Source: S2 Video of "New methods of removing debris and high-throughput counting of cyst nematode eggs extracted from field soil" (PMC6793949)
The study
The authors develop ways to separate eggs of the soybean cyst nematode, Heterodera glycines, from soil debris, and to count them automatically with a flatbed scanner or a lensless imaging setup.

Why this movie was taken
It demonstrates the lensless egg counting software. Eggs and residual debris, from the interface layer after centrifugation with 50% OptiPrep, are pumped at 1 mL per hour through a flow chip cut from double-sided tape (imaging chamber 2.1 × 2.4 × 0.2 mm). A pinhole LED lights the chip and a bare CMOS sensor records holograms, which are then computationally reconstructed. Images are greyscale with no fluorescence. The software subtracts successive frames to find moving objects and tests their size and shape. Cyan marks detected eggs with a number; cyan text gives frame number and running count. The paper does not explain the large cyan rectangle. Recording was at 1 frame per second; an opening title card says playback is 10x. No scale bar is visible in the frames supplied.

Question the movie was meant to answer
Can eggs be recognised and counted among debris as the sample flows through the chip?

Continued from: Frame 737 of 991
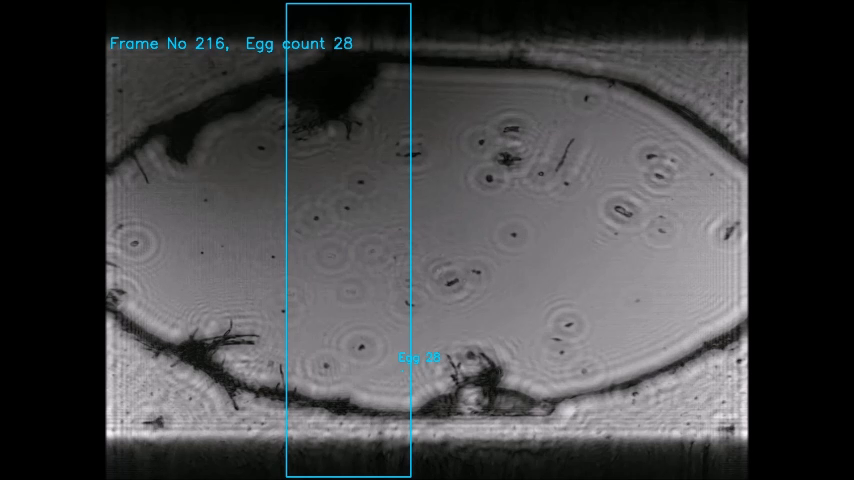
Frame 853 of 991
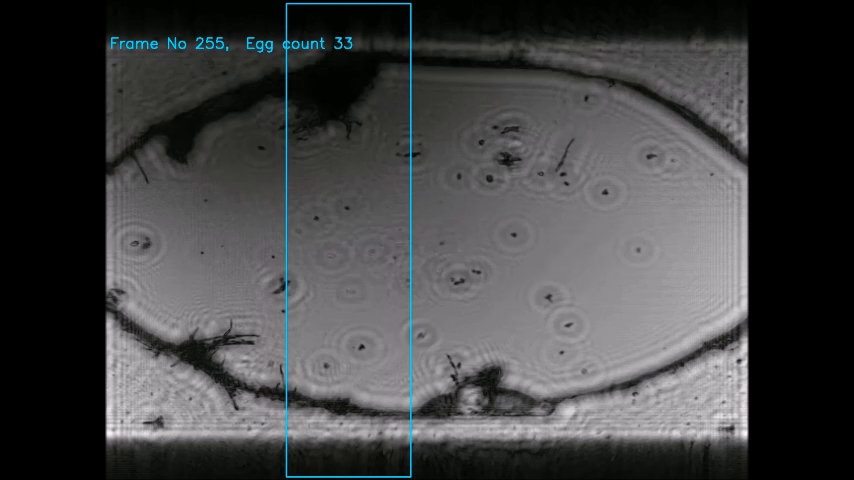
Eggs keep arriving sparsely: the count rises from 28 to 33 in 39 seconds, about 460 per mL here and 470 overall. Three are added by second 229, then two in 26 seconds, which fits patchy supply, as the upstream fluid is thin again at the end.

Egg 31 is the most convincing. A smooth capsule, matching egg 13 in length and width, lies about 6% of the visible channel downstream of its label, as the one-second lag predicts, and keeps its size as it swings round. It stays in the zone for another second or two without being recounted, unlike the capsule labelled 22 and 23. The other four are irregular: 29 and 30 are kinked fragments, 32 is tapered and ragged, and 33 is a clump of separate pieces, so debris or hidden eggs may be in the count. A small pale-centred ring at second 235 is unlabelled; it could be an end-on egg or a spore.

A long, slender, slightly curved body crosses from second 217 to 223 and is rightly not counted. It is about 3.5 times as long as the capsules. If those are eggs of about 5,000 square micrometres (PMC6002363), it is roughly 0.43 mm long, near the half-millimetre length of a hatched second-stage juvenile (PMC6929653). It bends little, so a juvenile carried passively or a fibre would both fit. The body overlapping wall debris at egg 28 moves on within a second.

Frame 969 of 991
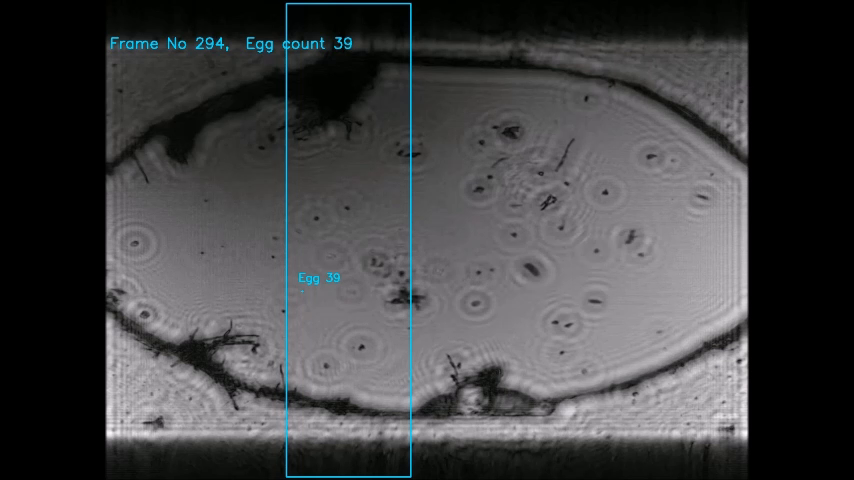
The count climbs in spurts, from 33 to 39 over 39 seconds, about 550 per mL here and 480 overall. Three are added by second 265, none until 287, when upstream fluid has been thin, then three more as debris returns. That fits the patchy supply inferred earlier.

Only one of the six is a good egg. Number 38 is a smooth capsule that matches eggs 13 and 31 in length and nearly in width, and it can be followed out of the zone as one of the smooth ovals now downstream. Of the rest, 34 is a notched curved piece, 35 and 36 are coarse clumps, 37 is a V of two thin pieces, and 39 is a thick lobed body beside a branched clump, with which it seems to merge a second later. These may be debris or clumps hiding eggs.

The clump counted as egg 35 shows what such debris does to the channel. It runs into the upper lodged clump at second 260, stays against it for about four seconds, and by 265 the two leave as one mass, freeing a deposit that had held for over 200 seconds. A pale-centred oval, possibly an egg, appears near the inlet wall by second 285 and remains. This qualifies my view that fouling comes mainly after counting: an egg held here would be missed unless released.

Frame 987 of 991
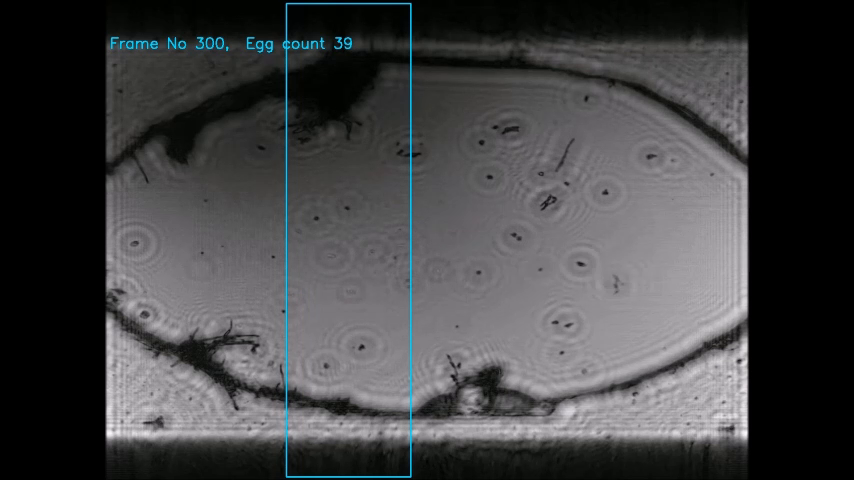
No further egg is recognised as the last dense batch washes out, leaving 39 eggs in 300 seconds, about 470 per mL by software count. Upstream fluid is thin again, so sparse supply probably explains much of this pause. One dark, compact oval near the zone's downstream edge at second 298 goes unlabelled and moves on at about 14% of the visible channel per second, but it is less than half as long as the capsules counted as eggs, so rejecting it on size is reasonable.

The smooth capsule counted as egg 38, now well past the zone, swings from one oblique angle to the other, then crosswise, while its length stays within about a tenth. That is how a stiff-shelled egg should tumble in shear, although a rigid plant fragment would too.

The coarse mass linked to egg 39 advances about 12% per second. Another clump sweeps over a lodged rod and then a speck without dislodging either, so contact does not always free deposits, unless they pass at different depths. The suspected egg near the inlet wall remains stuck.

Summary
*Heterodera glycines* eggs have a stiff shell that preserves their size and capsule outline, and unhatched eggs cannot swim. Pumped flow therefore carries them alongside soil debris, mostly at about 6 to 20% of the visible channel per second, probably depending on depth and distance from the walls. Moving bodies are tested as they cross a probable counting zone, and each label marks where a body lay one second earlier.

By clock seconds, the count reaches 7 by 20, 15 by 76 and 23 by 127. It stalls until 182, when upstream fluid has at times been nearly empty, then resumes with fresh debris and ends at 39 by 294. That is about 470 recognised objects per mL over 300 seconds, not a confirmed egg density: only six of the 39 counts are clearly smooth, egg-like capsules, and two of those are the same body.

Debris lodges, catches other fragments and is often swept off by the next coarse clump; two such clumps had just been counted as eggs (19 and 35). Most fouling lies past the zone, but small bodies also stick upstream of it, inside it and at its downstream edge. Embryos, hatching and viability are never resolved.

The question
Only partly. The software does recognise smooth capsules in flow: eggs 4, 13, 31 and 38, and the one labelled both 22 and 23, are all about twice as long as wide and of nearly the same size (frames 151, 277, 853, 969 and 541). But most other counted bodies are branched, lobed, kinked or clumped, so the test seems to select roughly egg-sized or larger bodies more reliably than smooth ones. Some may hide eggs. There are errors both ways: one capsule is counted twice (by frame 541), and a matching capsule crosses the zone at second 204 uncounted (before frame 737). The smaller ovals ignored in frames 343, 557 and 987 are less worrying, being too small to match the capsules. Fast bodies get one test or none, slow ones several. Without an independent count of the same sample, overall accuracy cannot be measured.

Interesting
1. A pale-centred oval travels and lodges with a forked fragment for about 70 seconds (frames 541 to 697). It could be an egg bound to root tissue or to a hypha; fungi are known to parasitise cyst nematode eggs. My confidence is low. Collect such pairs, view them at high magnification, stain for hyphae and sequence fungal DNA.

2. A capsule of about egg length has a clear interior, while the counted capsules are dark throughout (frame 737 against 277 and 853). It could be an empty shell, another stage or a plant cell; focus and depth could also matter. My confidence is low. Image sorted capsules by holography and then by conventional microscopy with a viability stain.

3. Recognised objects arrive in spurts with debris (frames 673 and 969). The simplest reason is that many of them are debris; eggs may also stick to organic matter, or the suspension may settle unevenly. I am fairly confident of the patchiness, not its cause. Compare arrival intervals with stirring, mild surfactant and purified eggs.

4. A slender body about 3.5 capsule lengths long crosses at seconds 217 to 223 (between frames 737 and 853). It could be a hatched juvenile, which would show hatching during storage or extraction, or a root fibre. My confidence is low. Look for active bending at a higher frame rate with the flow stopped.

